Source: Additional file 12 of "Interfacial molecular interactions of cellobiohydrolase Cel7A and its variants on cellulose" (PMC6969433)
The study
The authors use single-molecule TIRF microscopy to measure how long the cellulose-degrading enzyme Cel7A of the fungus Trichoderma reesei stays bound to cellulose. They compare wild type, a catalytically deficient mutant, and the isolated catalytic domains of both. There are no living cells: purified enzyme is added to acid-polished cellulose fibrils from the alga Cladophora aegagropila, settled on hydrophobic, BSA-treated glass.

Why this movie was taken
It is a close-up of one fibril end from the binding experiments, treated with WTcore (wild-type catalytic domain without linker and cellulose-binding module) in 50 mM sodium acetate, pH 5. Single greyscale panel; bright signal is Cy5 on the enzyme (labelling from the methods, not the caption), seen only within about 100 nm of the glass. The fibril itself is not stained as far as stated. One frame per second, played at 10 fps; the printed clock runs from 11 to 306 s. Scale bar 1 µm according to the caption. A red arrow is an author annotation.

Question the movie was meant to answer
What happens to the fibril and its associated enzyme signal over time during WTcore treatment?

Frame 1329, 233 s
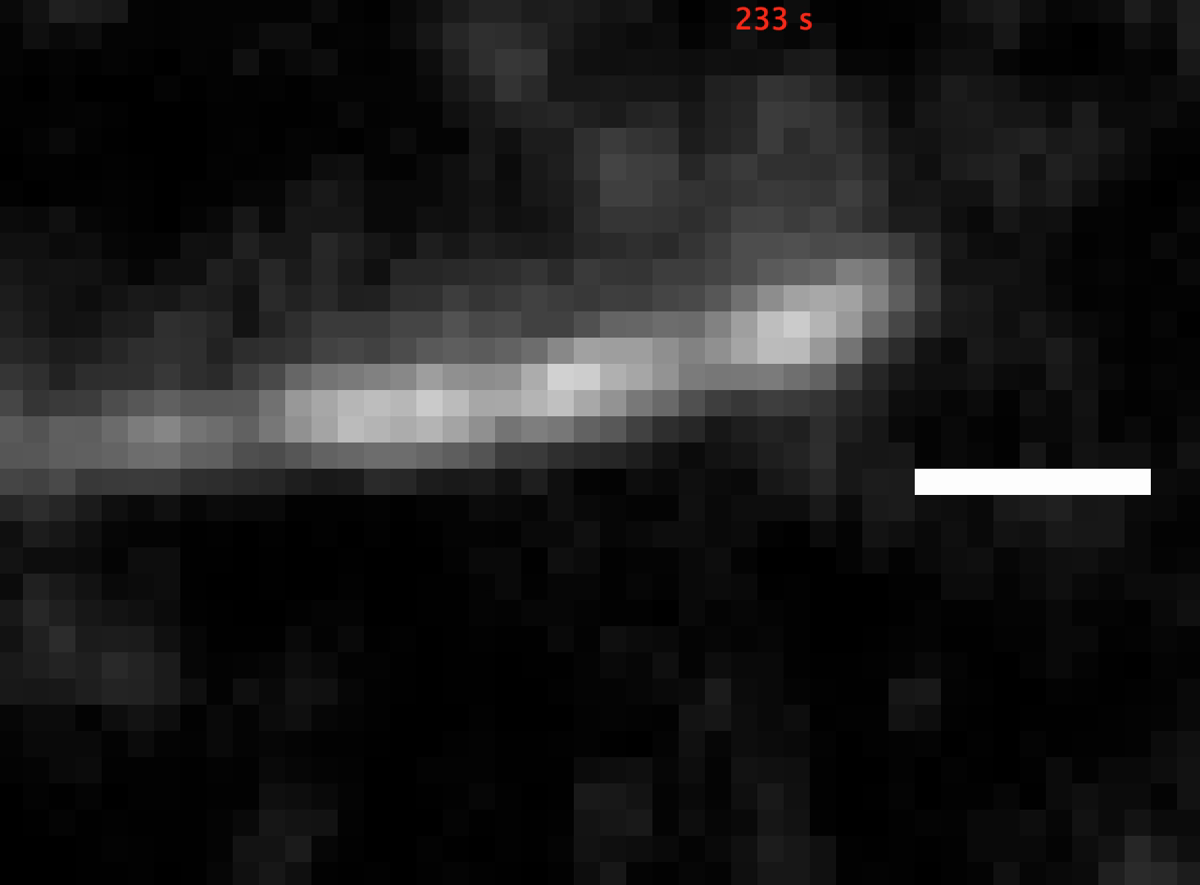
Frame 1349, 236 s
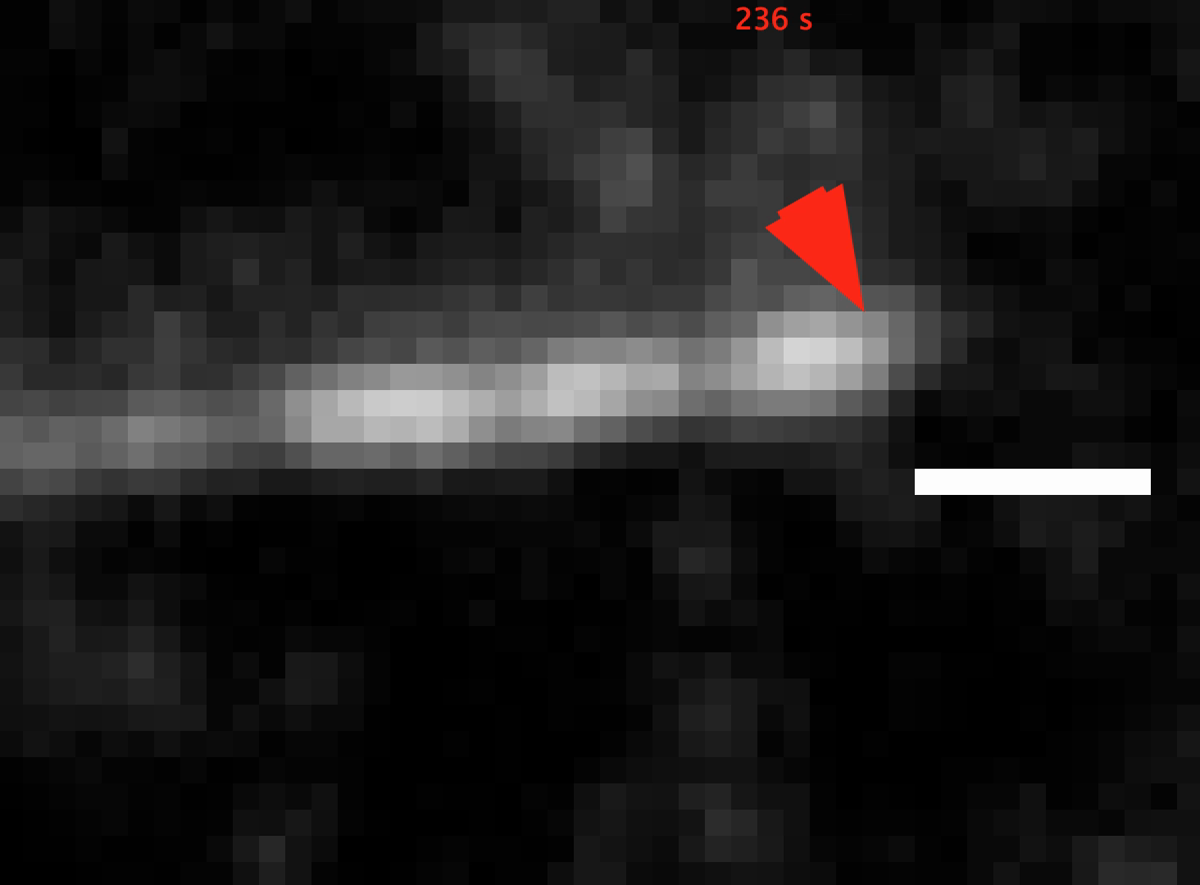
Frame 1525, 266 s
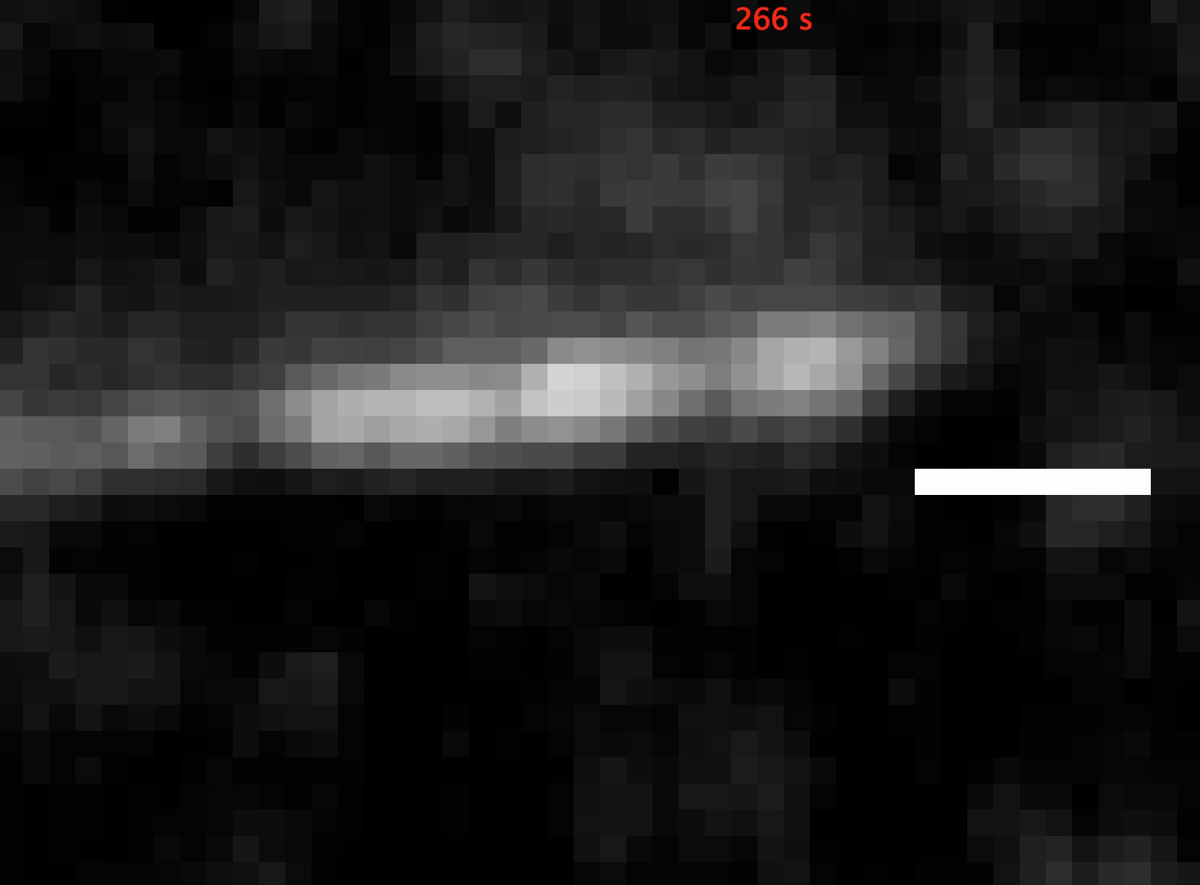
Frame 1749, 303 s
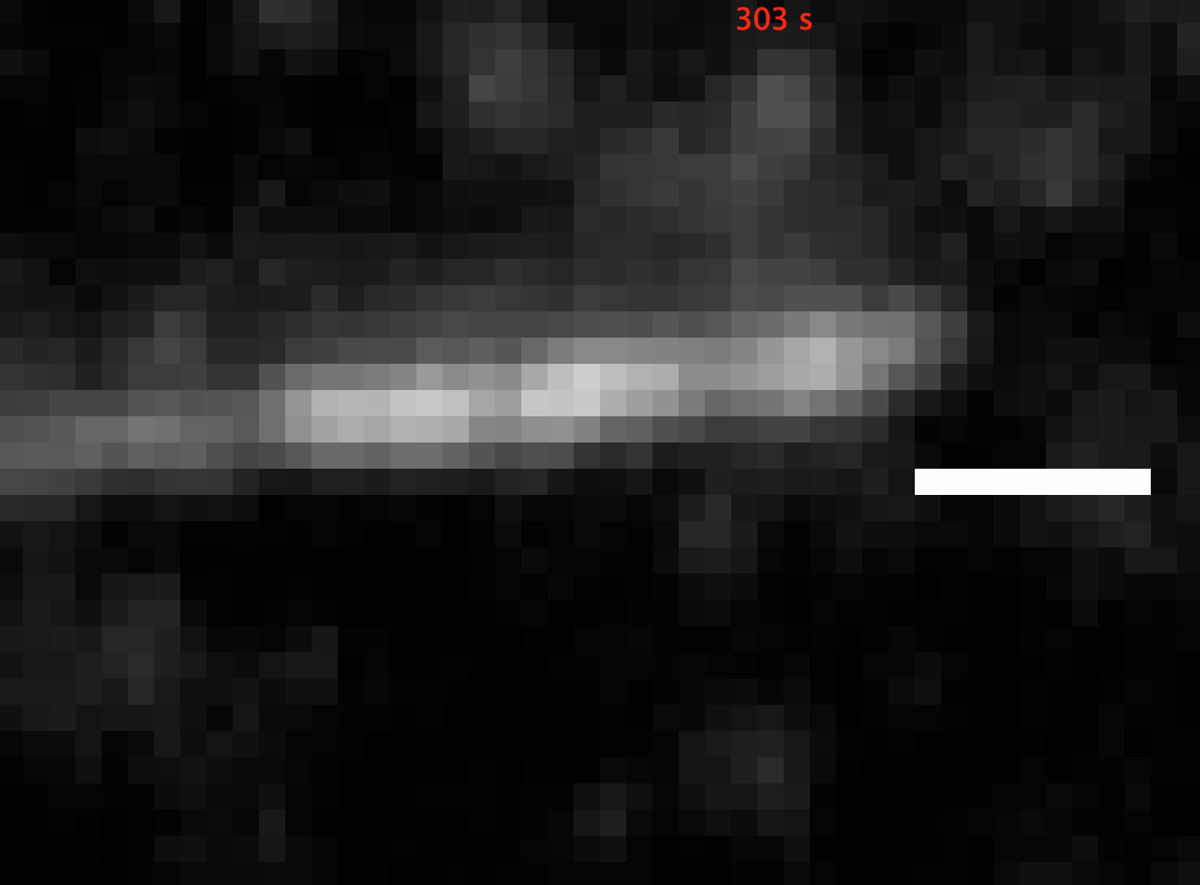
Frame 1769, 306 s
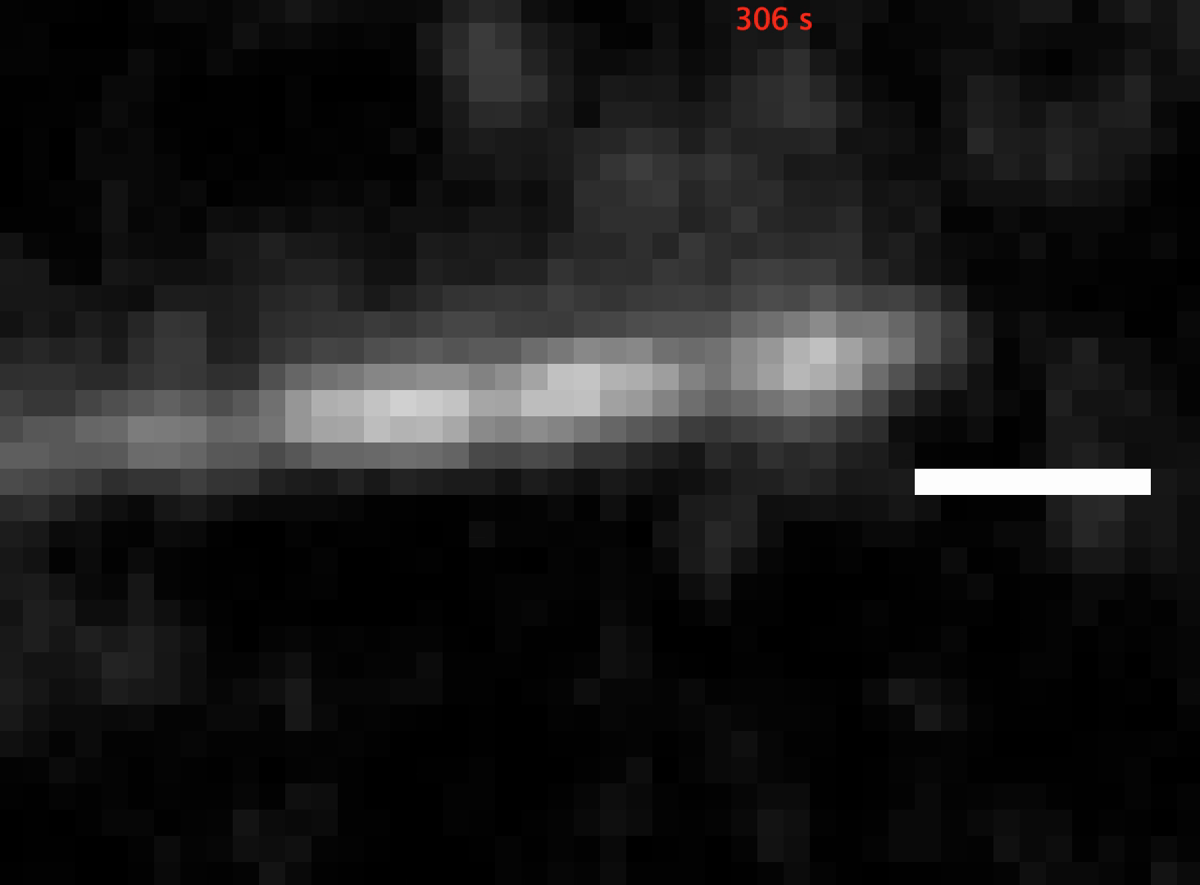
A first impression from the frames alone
Inner fibril and its side haze lose enzyme signal together in one second and do not recover. Frames show the inner stretch dropping by about a quarter, and the adjacent haze by about a third, between 231 and 232 s, while the two patches nearest the tip keep their signal. The drop persists to 306 s apart from a small late gain in the third patch. Independent unbinding or bleaching of many WTcore molecules should be gradual, so inference favours a single mechanical event: the fibril rising tens of nanometres in the evanescent field, or an enzyme-carrying strand separating from it. If a strand left, this would be removal of cellulose as a bundle, not chain by chain.

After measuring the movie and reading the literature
Cellulose fibril dims abruptly as it kinks
In one filmed cellulose fibril, the inner stretch lost about a quarter of its enzyme glow within one to three seconds, just before the fibril visibly kinked, and it stayed dim; the likeliest but untested reason is that this stretch rose slightly off the glass.

What cannot be tested comes first: the cellulose is unlabelled, height was not measured, and no close-up exists with inactive enzyme. Whether the fibril rose, and whether catalysis caused it, are inferences.

What is seen, in one fibril: a labelled catalytic domain lights up the fibril end, and for 220 seconds the light changes slowly. Between 231 and 232 s the inner half dims: about 20% in the fourth patch and left third patch, 12% in the right third patch, 3% or less in the two patches nearest the tip. It is the largest drop of the inner stretch in the movie, twice the next, 60-90% complete in one second, and lasting. Background, a nearby spot and the tip do not fall. The observation stands.

Independent unbinding or bleaching would give 0.2-12.5% in two seconds, so a single mechanical event is favoured. The first reader missed that this opens the kink the authors mark at 234-236 s. The outer tip half shifts 20-27 nm at 232 s, larger than in any of 208 earlier windows, then swings about 150 nm. Haze loss cannot fake this. Nearer the pivot, columns 19-22 did not shift, and edge tests were weak in two of three groups.

The surviving fraction is 0.69-0.75 across columns differing almost two-fold in brightness. It is lowest at 0.71, rising to 1.00 at the second patch and 0.83 at the image edge, as an arch in the evanescent field would give: nominally 30 nm. Against simple lifting, the haze loses more than the fibril, requiring a roll or some lost material. Strand loss remains about one in five; removal of cellulose as a bundle is not supported. Dye reorientation is untested.

Dimming accompanies 2 of 2 recorded kinks. In Additional file 11 the middle falls to roughly half within one sampled interval, with its pattern preserved. But there the dim part is the swinging arm, it partly recovers, and dimming does not lead the swing. The two-second lead is therefore 1 of 2. Whole-field scans of three movies were too insensitive to count.

The source reports the kink, not the dimming; Fig. 9 shows dimming uncommented, and Fig. 1 only the optics. Reading height from evanescent intensity is standard; AFM papers describe slower peeling and splitting. What is left as new is modest: kinks come with abrupt proportional dimming, once beforehand. Variable-angle TIRF or labelled cellulose would decide between lifting and loss.

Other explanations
1. An enzyme-carrying strand or frayed layer leaves (about 22%). For: haze on one side loses proportionally more; abrupt and lasting. Against: must remove nearly the same fraction at each column; no departing object seen. Not excluded. 
2. Shape change makes many enzymes unbind together (about 6%). For: abrupt, and coincides with movement. Against: needs equal fractions along the stretch, and rebinding over 70 s restores nothing in most bands. 
3. Independent unbinding or bleaching (under 2%). Time constants 15, 99, 389 s (binding) and 195, 1100 s (bleaching) allow 12.5%, 2.0%, 0.5%, 1.0%, 0.2% in 2 s before rebinding. 
4. Dye orientation change with fibril rotation (about 8%). Untested; a roll without in-plane turning could contribute and would also be proportional. 
5. Lamp, focus, drift, splice or display (about 2%). Background, spot and tip flat; one frame per second throughout.

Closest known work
Nearest: PMC6969433 (source, opened). Same event; reports the lateral kink. Left as new: the abrupt proportional dimming, and its start about two seconds before the marked kink in 1 of 2 events. 
PMC4285862 (opened, passages): evanescent intensity falls exponentially with height and has been used for axial position; same principle, no cellulose. 
PMC4828794 (opened, passages): AFM of CBH I peeling microfibrils raised 11-24 nm, on a scale of minutes; similar height scale, supports strand peeling as a rival. 
PMC5815216 (opened, passages): AFM ribbon splitting over hours with LPMO; Cel7A alone caused no separation. 
PMC13010264 (opened, passages): AFM lateral peeling and thinning by cellulases; no abrupt lift in passages read. 
PMC8390518 (opened, passages): TIRF tracking of Cel7A; no fibril movement in passages read. 
PMC10799419, PMC10824242, PMC4491835: search results only.

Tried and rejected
Instrument change: rejected. Fixed-amount loss: rejected in favour of proportional loss. Tip shift as a by-product of haze loss: rejected by simulation, at most 0.04 of about 0.2 pixel. First whole-field scan was swamped by diffuse background; the refined scan had low sensitivity and marginal hits with both active and inactive enzyme, so no conclusion on catalysis. Its positive control was found in both kink movies. Gaussian fit for columns 0-4 unstable, not used. Suspected scale-bar error dropped: 9 camera pixels at about 111 nm, fitting a 56 um field of 512 pixels and file 11's bar.

